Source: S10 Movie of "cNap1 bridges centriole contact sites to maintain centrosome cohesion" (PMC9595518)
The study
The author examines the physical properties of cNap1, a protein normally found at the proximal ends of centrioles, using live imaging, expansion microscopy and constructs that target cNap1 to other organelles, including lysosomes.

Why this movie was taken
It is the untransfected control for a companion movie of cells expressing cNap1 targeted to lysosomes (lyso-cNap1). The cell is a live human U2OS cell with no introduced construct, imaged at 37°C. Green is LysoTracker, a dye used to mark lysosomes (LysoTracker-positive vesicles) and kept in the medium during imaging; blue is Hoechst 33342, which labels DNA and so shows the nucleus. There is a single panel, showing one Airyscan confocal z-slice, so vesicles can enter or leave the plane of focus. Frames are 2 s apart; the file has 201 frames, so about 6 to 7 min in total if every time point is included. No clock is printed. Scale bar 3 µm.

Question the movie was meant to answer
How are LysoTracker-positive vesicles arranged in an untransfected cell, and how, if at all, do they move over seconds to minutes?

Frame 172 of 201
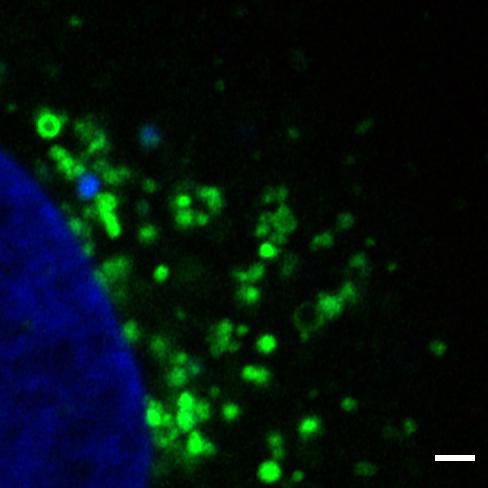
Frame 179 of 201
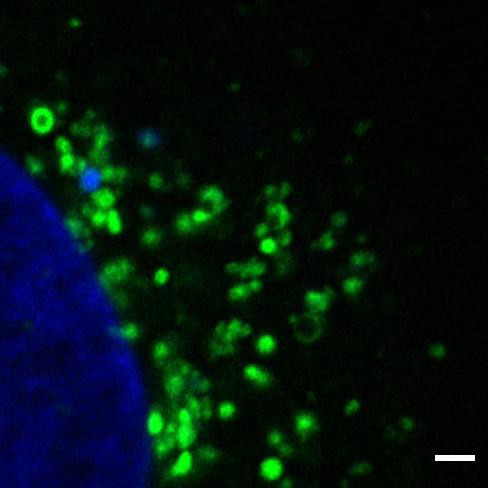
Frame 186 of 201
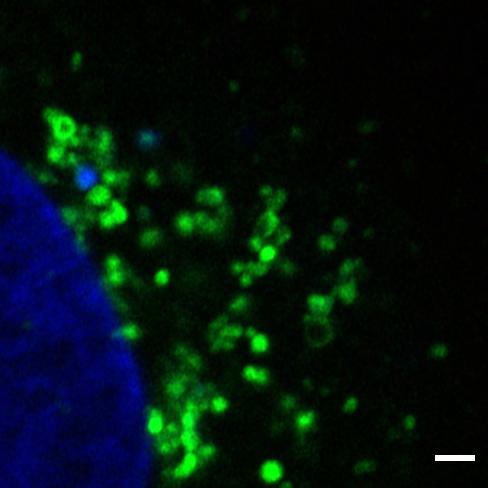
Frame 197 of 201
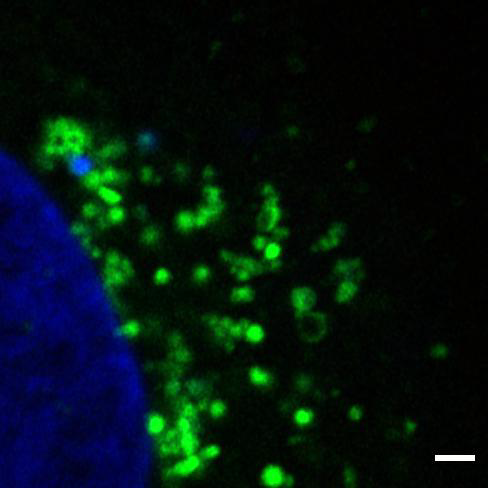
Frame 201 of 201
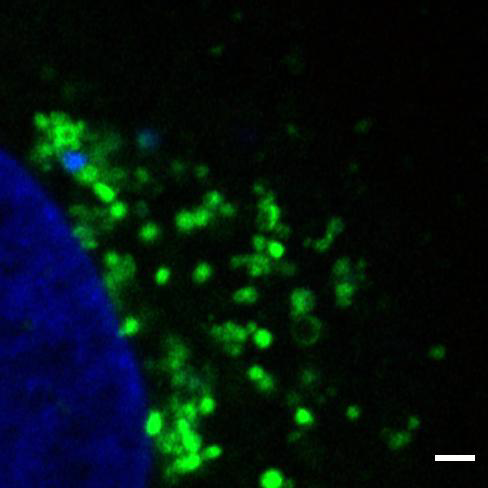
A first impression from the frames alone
A nuclear-edge lysosome holds a pointed LysoTracker extension across the nuclear outline for about 45 s. Seen: a lysosome abutting the nucleus carries a short pale wedge or strand that overlaps the Hoechst area in frames 178, 179, 183, 186 and 189, and less clearly in frames 195-201. It stays at almost the same place on the edge while lysosomes elsewhere move. The notes describe a thread over the nucleus only at frames 63-69, at a different site, so lysosomal signal crosses the nuclear outline at two or more places. Inference: the lysosome may sit in a groove or invagination of the nuclear envelope, or a tubule may be anchored to the envelope. The simpler alternative is that the nuclear edge slopes within the optical section, so a tubule above or below the nucleus appears to cross it.

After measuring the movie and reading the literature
Lysosome tip overlaps nuclear edge without displacing DNA
In one unmodified human cell, a vesicle stained as a lysosome kept a faint pointed extension across the outline of the nucleus for most of 48 seconds, but the DNA signal there did not drop, so the tip most likely lies just above or below the nuclear edge rather than in a groove.

This is one event in one cell. No z-stack or envelope marker exists, so the decisive test, the tip's height relative to the nucleus, cannot be run.

Seen: a LysoTracker-positive vesicle sits at the nuclear edge from about frame 170. It is round until frame 177. At frame 178, within one 2 s step, a dim tapered strand appears on its nuclear side. Green signal 0.67 µm inside the Hoechst outline exceeds the maximum of the preceding 28 frames in 22 of the last 24 frames, failing only at 195-196. The reader's duration is therefore about right, with a gap. The tip reaches 1.33 µm inside the outline, but only 6 of 24 frames pass a strict 1.1 µm test, and later frames barely exceed the vesicle's own blur halo. Staying in place is unremarkable beside the two other edge vesicles tracked.

Does it indent the nucleus? A groove should exclude DNA. When the wedge appears, Hoechst changes by -2.75 of 101.5 levels, within the null spread. Artificial wedge-shaped notches give -7 for 10% exclusion and -20 for 25%; a fully excluding 150 nm channel gives -15.6. The outline also stays where the no-notch simulation puts it. A weaker channel (25%, -2.9) would be missed.

Against this reading: Hoechst at the site was locally low before the wedge, its ratio to neighbours falling from 0.945 to 0.885 by frames 150-166. The time test cannot see a shallow groove already there. Yet the site's own intensity barely changes and ranks around the 34th-39th percentile along the edge, so ordinary chromatin texture suffices. Persistence at one place also fits anchoring, and the nuclear slope here is not independently shown.

The movie offers its own comparison. In frames 16-24 a separate small vesicle moves in from the cytoplasm, overlaps the Hoechst area at 18-21 and is outside again by 22 (followed by eye). Vesicles in this cell can thus cross the outline without being fixed in it. With the thread at frames 61-85, 3 edge sites show deep overlap. Overlap above or below the nuclear margin is the simplest account (inferred, 0.80); whether the strand is a tubule or a second vesicle is unresolved.

S9, the only other LysoTracker movie opened, shows no such strand (0 of 1), but its lysosomes are altered. The paper uses S10 only as a mobility control, and Fig 5 and S3 Fig do not show this. Published work places late endosomes in envelope invaginations but reports Lamp1 lysosomes excluded; lysosomal tubules that extend and retract are known in U2OS cells after lysosome damage. What is left as new is one ordinary instance, not a mechanism.

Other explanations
1. Groove containing the lysosome or tip, formed with the wedge or already present: for, tip up to 1.33 µm inside, locally low Hoechst beforehand; against, no new drop or notch, 25% exclusion would be obvious, site not an outlier. 0.06.
2. Thin tubule in a narrow channel, or held at the envelope: for, 22 of 24 frames at one place; against, lost at 195-196, other edge vesicles equally still. A fully excluding 150 nm channel would be seen (-15.6), but a channel displacing only 25% of Hoechst (-2.9) would not; contact from above or below is untested. 0.11.
3. Separate dim vesicle over or under the nucleus touching the body: for, two-blob look at 178-180, onset within 2 s, a vesicle crossing at frames 18-21; against, taper, and partial movement with the body (tip-body depth r=0.38, weak). It is a form of the best explanation, about 0.3 within the 0.80.
4. Pure artefact of blur, compression or crosstalk: for, blocky chroma; against, present in green alone, sharp onset while the body is at similar depth and brightness. 0.03.

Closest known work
Nearest: PMC10415338 (opened passages). Rab7 late endosomes enter nuclear envelope invaginations in HeLa cells; Lamp1 lysosomes are excluded, including in noninfected cells. Same: endolysosomal compartment at the nuclear edge. Differs: membrane-marked invaginations; here only LysoTracker, which does not separate late endosomes from lysosomes.
PMC5362417 (opened passages): late endosomes associated with envelope invaginations, also seen live after extracellular-vesicle uptake. Differs: cargo-loaded cells.
PMC4579783 (opened passages): nuclear envelope-associated endosomes of limited mobility, EEA1-partial, Rab7 and Lamp1 negative. Differs: toxin cargo.
PMC11188082 (opened passages): live lysosomal tubules in U2OS cells that extend along microtubules and retract within minutes. Same cell line and short dynamic tubules; differs: LLOME-damaged lysosomes with LRRK2/JIP4 expressed, not at the nuclear outline.
PMC8632344 (abstract in listing only): tubulation in starved fibroblasts.
Left as new: only one observed instance of such a tip overlapping the nuclear outline in an untreated cell; no new mechanism.

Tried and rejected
Two edge-fitting scripts failed, replaced by an Otsu outline. My first statement that the wedge was clear for only ~20 s was too narrow and is withdrawn: 22 of 24 frames are positive. My first statement that a ~100 nm tubule would necessarily escape detection was unmeasured; it is replaced by the channel simulation. The 0.868 ratio before the wedge was not evidence against an older groove, so a whole-movie spatial test was added. Unusual stillness not supported. Automated counting in S9 rejected because of the scale bar and concave nuclei. The S12 overlap is weak because that nucleus is dim. Searches for lysosome-nucleus grooves gave no matching lysosome tip.

